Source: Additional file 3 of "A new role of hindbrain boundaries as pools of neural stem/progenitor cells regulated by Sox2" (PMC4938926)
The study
The early hindbrain is divided into repeated segments, called rhombomeres, separated by boundaries. The authors study the cells of these boundaries in chick embryos, using marker staining, live imaging, cell labelling, culture and changes in the activity of the transcription factor Sox2.

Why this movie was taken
To follow living cells in and around a boundary. The hindbrain of a stage 18 embryo was isolated, its roof plate opened, and the tissue kept in culture medium; no genetic manipulation or drug is mentioned. Hoechst (blue) stains the nuclei of all cells; it does not report Sox2 or cell type. Confocal time lapse. The first segment is a low-magnification view with a labelled rhombomere between two labelled boundaries; the second is a magnified view of one boundary, between dashed lines, with a rhombomere on each side. Coloured arrowheads were added by the authors to mark cells. The text gives 6–8 h of filming, probably one image every 250 s; no clock or scale bar is seen in the frames supplied.

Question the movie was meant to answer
Do cells in the boundary and the neighbouring rhombomeres divide or change position during filming, and if so, where and in which direction?

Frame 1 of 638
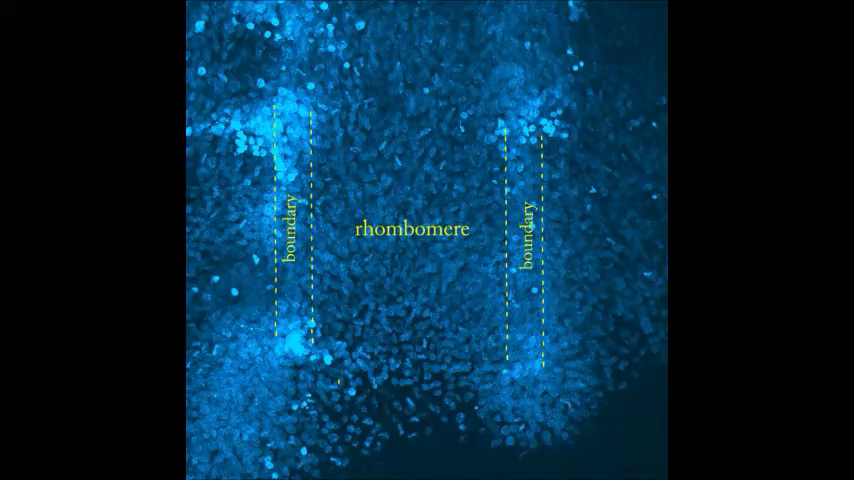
The hindbrain neuroepithelium at stage 18 is a sheet of elongated neural progenitors, divided into rhombomeres by narrow bands of boundary cells. In neuroepithelia generally, each progenitor spans from the ventricular to the outer surface, and its nucleus shuttles between them with the cell cycle: DNA is copied deep, and the cell rounds up and divides at the ventricle. Daughters either remain progenitors or leave to become neurons. Earlier work shows that rhombomere cells rarely mix across boundaries and that boundary cells tend to cycle more slowly. The film asks whether cells of either region divide here, and whether they stay put or move between compartments.

At the start, the tissue still keeps its segmented layout, with one broad rhombomere lying between two boundary bands. Hoechst shows closely packed nuclei throughout; many rhombomere nuclei are oval or short rods, and some of the brighter bars could be metaphase plates, though a single frame cannot prove division. Very bright, compact, rounded nuclei cluster toward the ends of the boundaries. They are probably a mixture of condensed mitotic or dying cells and loose cells on the opened tissue, so brightness alone does not make them boundary cells. Staining also varies with tissue depth and folding, and no movement can be judged yet.

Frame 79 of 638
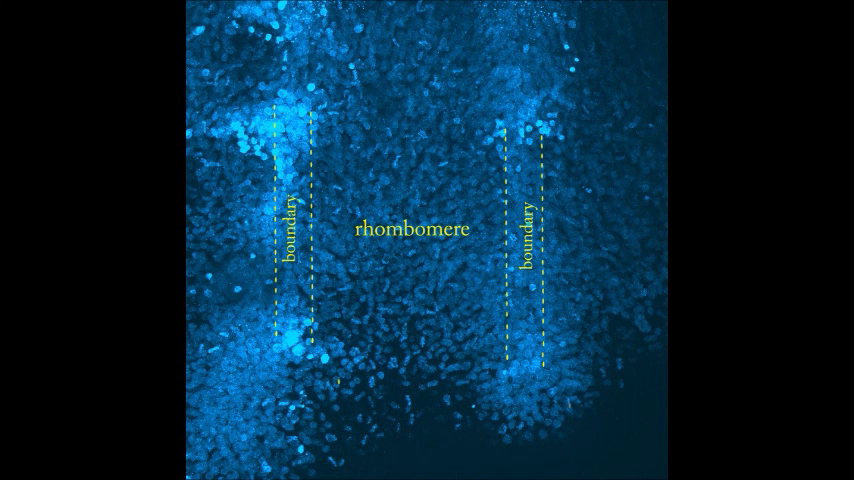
The rhombomere progenitors are cycling. Near the free margin, one condensed nucleus opens into a ring, and by the end of the interval its chromatin forms two curved bars facing each other and drawing apart, as sister chromosome sets do in anaphase. Both sets lie in the same optical section, so this spindle lies roughly in the plane of the sheet and both daughters stay in the rhombomere. Elsewhere, short bars seen at the start are no longer recognisable and others appear, which fits nuclei reaching the ventricular surface, condensing and leaving; a slight change in focus could exchange some of them. The interval holds only about seven different images, roughly half an hour if they are 250 s apart.

The boundaries keep their position, and no nucleus can be followed crossing one. Small shifts of isolated bright cells are mostly shared by their neighbours, suggesting that the explant is settling rather than that cells are migrating.

Most of the compact bright nuclei at the boundary ends keep their form, although a few beside the second boundary dim or shift. This persistence weakens my earlier suggestion that some are mitotic; dying or loosely attached cells now seem likelier. Inside the boundary bands, no clear division is visible.

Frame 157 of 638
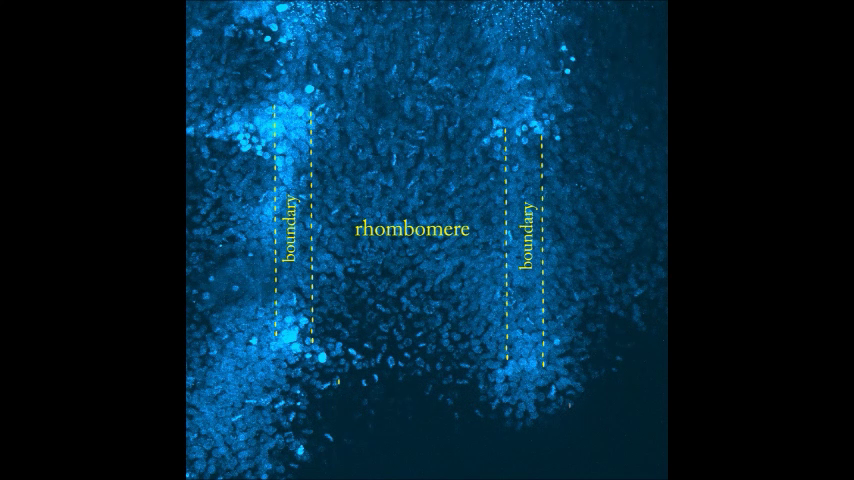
A rhombomere progenitor near the free margin completes anaphase in this interval. A compact bar, probably a metaphase plate, widens into a ring, and in the next image it has become two parallel bars; their gap then grows by about half, and the pair stays side by side. The plate must have held its chromosomes aligned for several images before separating them within one. Its spindle lies in the plane of the sheet and roughly across the boundary axis, but the cell sits well inside the rhombomere, so both daughters remain there. Other bars and ring-like figures near the rim are probably plates seen from different angles, as expected if the section grazes the ventricular surface.

The rhombomere tissue is probably relaxing or curling after dissection, so its free margin sinks out of the optical section. Nuclei along that margin drop out row by row, while the neighbouring boundary end keeps its packed lobe and retreats only slightly. So coordinated a loss fits bending or focus drift better than cells migrating away or dying one by one.

Both boundaries nearly hold their position, with no traceable crossing and no clear division inside them. The bright clump at the lower end of the first boundary persists, still favouring dying or loose cells.

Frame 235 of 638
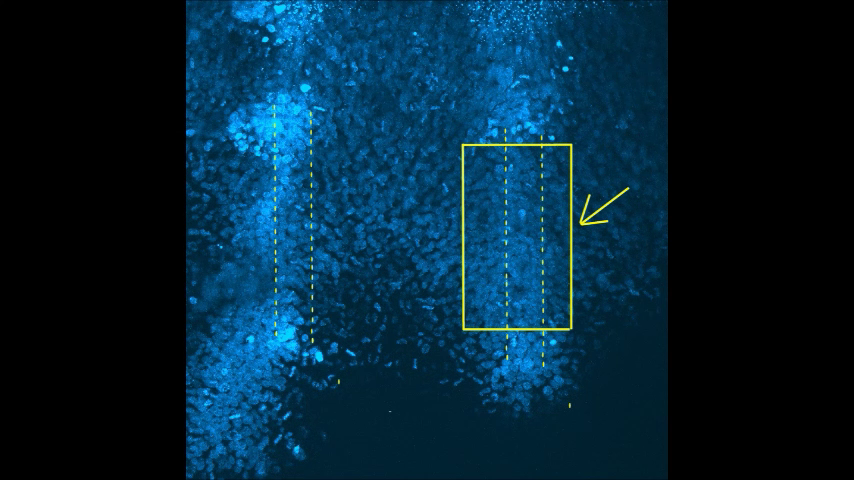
Progenitors divide in both compartments. In the rhombomere near its free margin, a broad condensed nucleus opens into a ring, then into two arcs and two parallel bars that stay apart, a clear anaphase in the plane of the sheet. Inside the second boundary, beside its edge with the labelled rhombomere, a compact chromatin mass is replaced late in the interval by two short parallel bars, one further along the boundary than the other. The boundary cell has therefore very probably divided too, with its daughters separating along the boundary's length, so neither is pushed into the rhombomere. Bars also recur among the packed nuclei beyond the first boundary.

Most other boundary nuclei are rounded and evenly stained, but this does not yet mean they divide less. Boundaries can form ridges on the ventricular side, so one section may cut deeper through them, among interphase nuclei.

The rhombomere sheet keeps tilting through the optical section: its free margin thins and draws back, while the packed lobe of the second boundary stays. No crossing is traceable, and the persistent bright clump still suggests dying or loose cells. The authors now box the second boundary with its flanks, where individual cells can be tested.

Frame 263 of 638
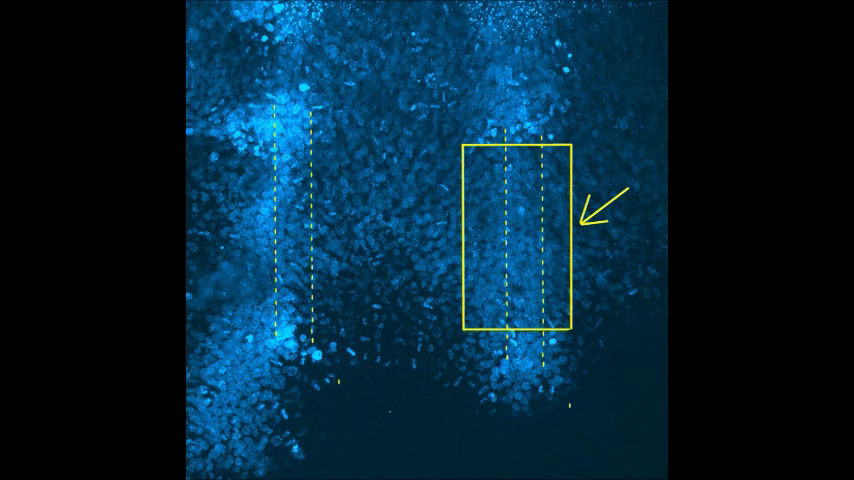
The rhombomere progenitors keep passing through mitosis one by one and out of step. Near the free margin, a mottled, condensed nucleus becomes two parallel bars, which move apart over the next few images and are still separate at the end: another anaphase in the plane of the sheet, with both daughters staying in the rhombomere. Other bars appear and fade on both sides of the first boundary within about four images, perhaps a quarter of an hour. Individual turnover like this suits brief chromosome condensation better than focus drift, which should affect neighbouring nuclei together.

Inside the second boundary, the presumed sister bars remain apart beside its edge, neither moving back together nor leaving along the sheet, so that division appears to hold. A few bars also lie at or just inside the first boundary's edges, so division there is not excluded.

Most boundary nuclei remain rounded and evenly stained, and none can be traced crossing. Along the rhombomere's free margin, nuclei keep dropping from view, as expected if the explant is still bending. The group of compact nuclei beside the first boundary's upper end thins too; loose or dying cells may be detaching, or the tissue there may be leaving focus.

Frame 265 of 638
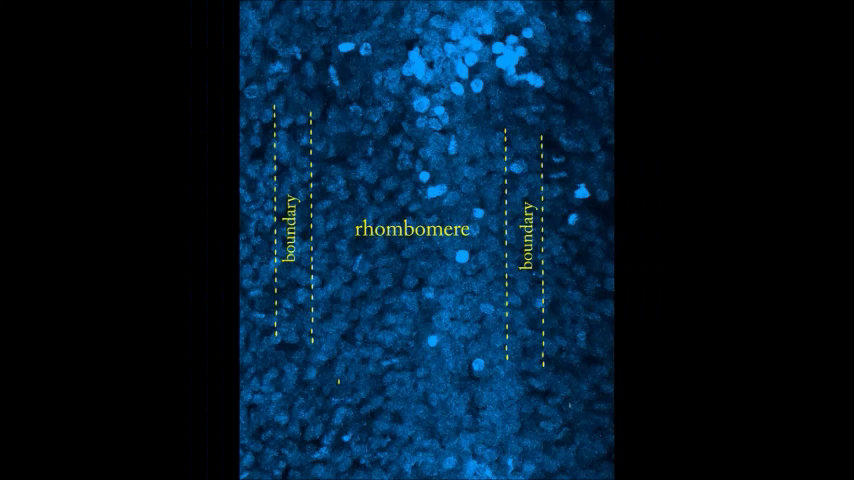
The rhombomere progenitors beside the second boundary may be dividing: two short bars lie side by side in one flank, about one and a half nuclear widths apart. They could be sister chromosome sets in anaphase, separating roughly along the boundary's axis, but they differ in shape, and two neighbouring metaphase plates would look similar; one image cannot decide. Isolated bars in the opposite rhombomere could also be metaphase plates.

The film has cut to the magnified boundary, so the change in layout is not tissue movement. It also appears to step back in time: the nuclear pattern fits the start of the wide view poorly and its end even less, as expected if this image was taken somewhat before the wide view opened. The divisions seen so far therefore lie ahead of this moment, not behind it.

The labels and dashed lines seem carried over from the wide view; the boundary is probably the denser central band under "rhombomere". Its nuclei are mostly rounded and evenly stained, but a bar in its upper part leaves division there possible. Smooth, compact bright nuclei cluster at its upper end and dot its length, perhaps dying or loose cells. Movement between compartments cannot yet be judged.

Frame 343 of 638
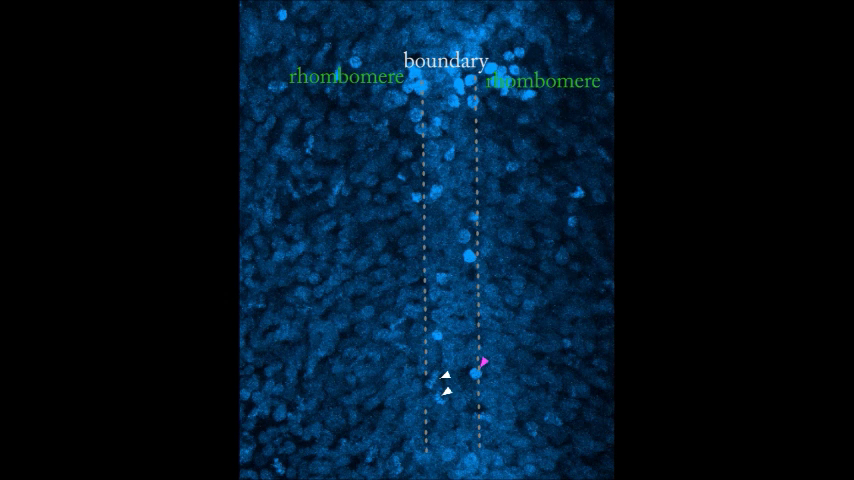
Two neighbouring boundary cells are probably entering mitosis. The authors mark one faint, evenly stained nucleus and then two; the chromatin under both marks then turns mottled and steadily brighter, the lower first. Sisters fresh from a division should do the reverse, starting as compact bars and fading as they decondense, and no plate or splitting bar comes before the second mark. So the widening gap between marks is weak evidence for a division, although the authors' marks suggest one.

A compact, bright nucleus nearby moves independently: it drifts into the boundary, turns back, and then jumps about two nuclear widths in a single image to the line on the opposite rhombomere's side before returning to it, while bright neighbours barely shift. Tissue settling cannot explain this. So quick a move suits a loose or freely crawling cell better than a progenitor anchored in the epithelium. Bright nuclei higher up also rearrange near the other edge.

In the rhombomere beside that edge, a mottled, rounded nucleus becomes a compact bar and then disappears, fitting chromosome condensation into a metaphase plate. In the opposite rhombomere, the two parallel bars do not spread; one remains in the next image, then a single bar lies between their former places. Two separate plates, or a change of focus, now seem as likely as anaphase.

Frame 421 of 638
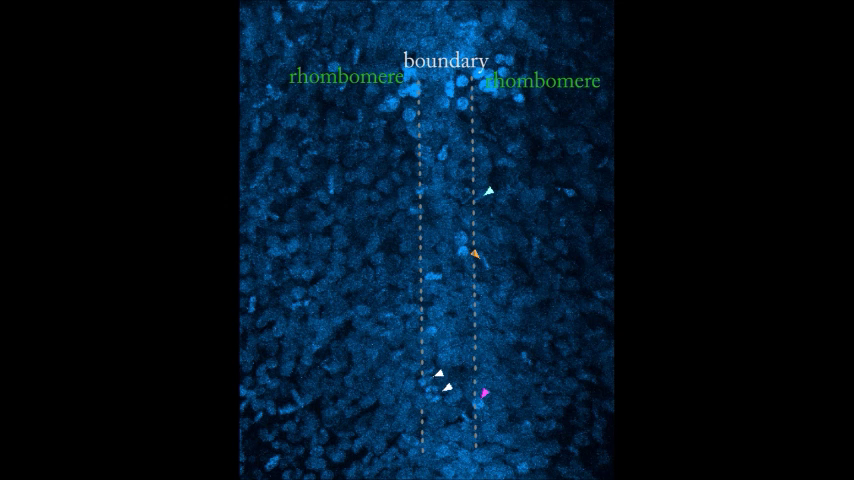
Boundary cells are in mitosis. Both white-marked nuclei repeatedly show compact bars, then broader mottled figures, then bars again, as expected of metaphase plates that rock between edge-on and face-on views. Two condensed plates side by side mean two neighbouring progenitors dividing, not two fresh sisters, so the presumed division of one marked cell into this pair no longer fits. Both stay inside the boundary, and neither splits yet.

Higher in the boundary, a mottled nucleus persists for most of the interval and then becomes a compact bar lying across the boundary, as when chromosomes align in metaphase. If it kept that angle, its spindle would lie along the boundary's length and both daughters could stay inside, but no separation is visible yet.

The compact wandering cell moves up into the boundary, returns to its edge, then shifts several nuclear widths along it late in the interval, ending across the line. White-marked neighbours barely move, so this is independent motion. Its reversals resemble searching or loose attachment more than steady directed migration.

Two newly marked nuclei lie in the rhombomere just beside that edge. One bar changes its tilt and becomes faint; the other becomes clearly elongated. Both could be mitotic, but neither visibly splits. Several bright boundary nuclei dim or disappear, perhaps by leaving focus or detaching.

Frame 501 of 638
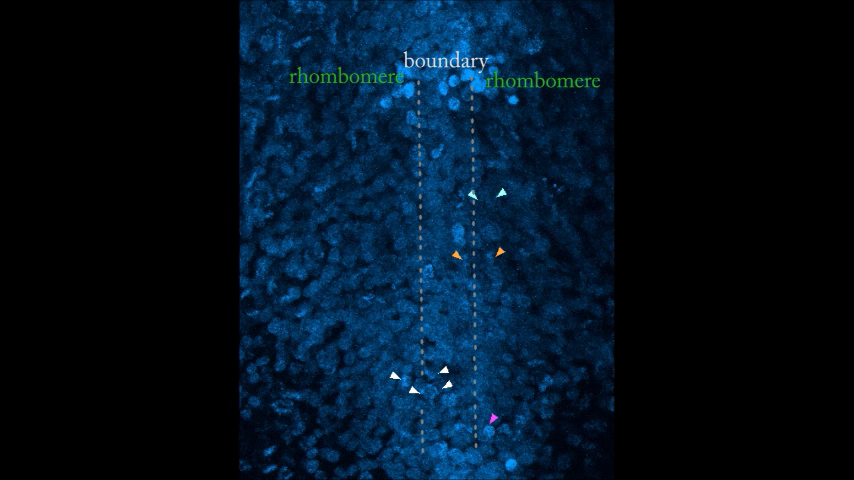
Progenitors at the boundary's edges complete mitosis, with daughters separating mainly across the boundary. One of the two white-marked plates, lying on the line, splits into two sets that move apart; one ends nearly a nuclear width out in the rhombomere, the other stays inside. Beside the opposite edge, a marked plate just outside the boundary splits late, and its sets draw about two nuclear widths apart, one inside the drawn line and one in the rhombomere. The inward placement is less secure: the whole tissue has drifted that way past fixed lines, and once this is allowed for, the inner daughter lies about at the edge. The other marked pair there is too faint to confirm.

The second white-marked nucleus has not divided, although the authors already give it two marks: its chromatin stays one plate, rocking through bar and ring views and ending as a single bar across the boundary. It has been condensed for about twenty images, more than an hour if they are 250 s apart, so anaphase may be delayed.

Deeper inside the boundary, the suspected metaphase plate turns from across to along its axis and then starts to broaden. Spindle rotation is likely, so its first angle does not foretell where its daughters will go.

The wandering cell hovers at the line, then moves along the edge and ends within the rhombomere; it may be migrating or loosely attached.

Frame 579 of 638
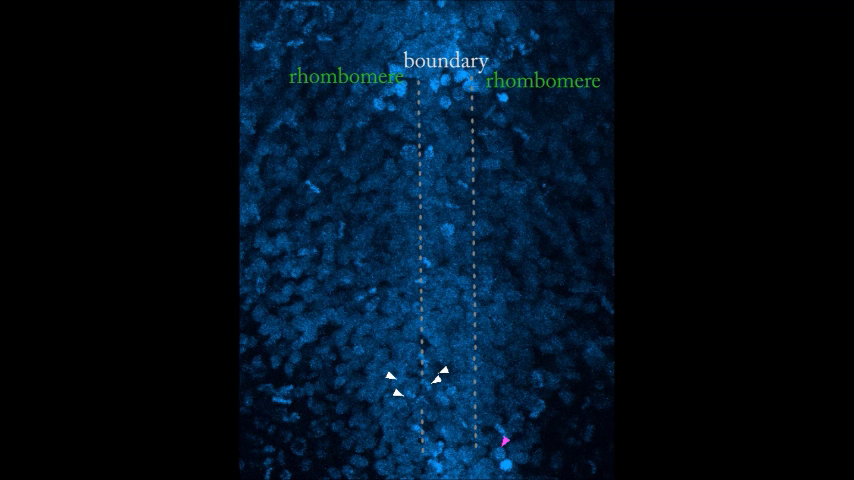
Two cells inside the boundary very probably complete anaphase, so division is not confined to its edges. The plate followed earlier turns back to lie across the boundary and then becomes two parallel bars; their gap grows to nearly two nuclear widths along the boundary's length. Both daughters remain at the boundary's rim, although one is crossed by the fixed line as the tissue drifts. Near the opposite edge, another bar lying across the boundary broadens into a ring and gives two parallel bars, which also separate mainly along its length and stay inside.

The second white-marked plate now splits too, but across the boundary. One set stays inside and the other comes to lie outside the drawn line, mainly through the split itself and then drift shared with its neighbours. Against the drifting tissue it lies only about at the edge, so this is not a secure crossing; its sister pair's outer daughter lies farther out. The authors stop marking the two pairs at the opposite edge, so their fate is unknown.

In the rhombomere, a mottled nucleus condenses into a bar that turns through a large angle without splitting, probably a metaphase plate whose spindle is rotating.

The wandering cell stays almost still, then moves along the edge and deeper into the rhombomere, against the shared drift. This favours active migration, though loose attachment remains possible.

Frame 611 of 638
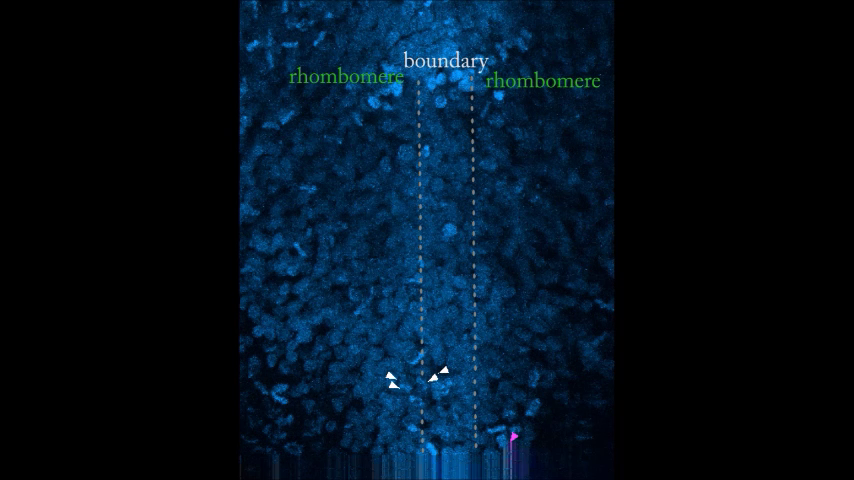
Rhombomere progenitors are still entering mitosis, and their spindles are probably turning before anaphase. Away from the boundary, a mottled nucleus condenses quickly into a bar, which then rotates steadily from lying across the boundary axis to a steep angle without splitting. Beside the opposite edge, another bar swings from steep to crosswise. If both are metaphase plates, the final division axis is set late, so a plate's early angle is weak evidence for where the daughters will go.

At the boundary's edge, near the white-marked cells, chromatin already condensed against the line shows a bar, then a broader mass, then a slightly curved bar, probably another metaphase plate rocking. It does not split before the film ends.

The two presumed daughter pairs inside the boundary stay apart and roughly in place, still as short bars, so those divisions hold. The four white-marked nuclei remain two inside and two outside the drawn line. One outer nucleus shifts slightly along the boundary; the rest barely move, so the daughters are holding place.

The wandering cell hardly moves, which weakens the case for steady migration. Its final loss behind an edge-filling artefact is not death.

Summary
The stage 18 hindbrain is a sheet of neural progenitors, divided into rhombomeres by boundary bands. Known from other neuroepithelia, nuclei rise to the ventricular surface to divide. In the wide view (to about frame 263), both boundaries persisted while rhombomere cells near the free margin divided: four plates or rings could be followed into separating pairs (by 75, 141, 201 and 237). The margin itself left focus, probably through tissue bending. The magnified view, from 265, starts slightly earlier and then replays the same period, so its events must not be added to the wide view as later ones.

In the magnified view, two white-marked neighbours condensed (by 343) and rocked as plates (421), so I was wrong to read them as sisters. One split across the boundary by 467 and the other by 527; a cell beside the opposite edge split by 503. Two cells inside the boundary then split along its length (541–557). One compact cell wandered near the edge throughout.

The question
Both regions divide. The rhombomeres do so clearly in the wide view. The boundary does too: two inner cells separated along its axis, and edge cells separated across it. Other work finds boundary cells less proliferative than rhombomere cells (PMC2656489); these few events, seen best on the dark margin, cannot compare rates.

Outward placement is best supported for one white-marked daughter. The other outer daughter, and the apparent inward placement at the opposite edge, lie about at the boundary's rim once shared drift is allowed for: by 579 boundary nuclei had shifted about a fifth of its width, and one flank about two fifths, past nearly fixed lines. The wandering cell moved outward overall after reversals (343–611). The authors' companion movies of dye-labelled boundary cells are described as showing outward movement, but this sample shows no measurable net flow.

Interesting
1. Plates turned through large angles before anaphase. One inner plate lay across the boundary, then along it, then across again, and divided lengthwise from that last angle (421–549). The axis may be set late. Some cells stayed condensed for about twenty images, over an hour at 250 s each; dye and light may have delayed them, since strong illumination prolongs mitosis in human cells (PMC10620154). Confidence is good for turning, low for cause. Test with labelled chromatin and spindles in 3D at lower light, then by disturbing LGN/NuMA.

2. Edge cells separated across the boundary line, inner cells along it. Position might influence the division axis, so that edge divisions place sisters in different environments while inner divisions keep the boundary's cells together. Confidence is good for the separations, low for the rule and for fate. Test by measuring many axes, with sparse membrane labelling, a boundary reporter and later Sox2 staining of sisters.

3. One compact nucleus reversed repeatedly, jumped about two nuclear widths within one image (323–331), then moved into the rhombomere against the shared drift. That suits a macrophage or loosely attached cell better than an anchored progenitor. Independent movement is fairly certain; identity is not. Test by photoconverting such cells, imaging their membranes in depth, and staining for progenitor, macrophage and death markers.

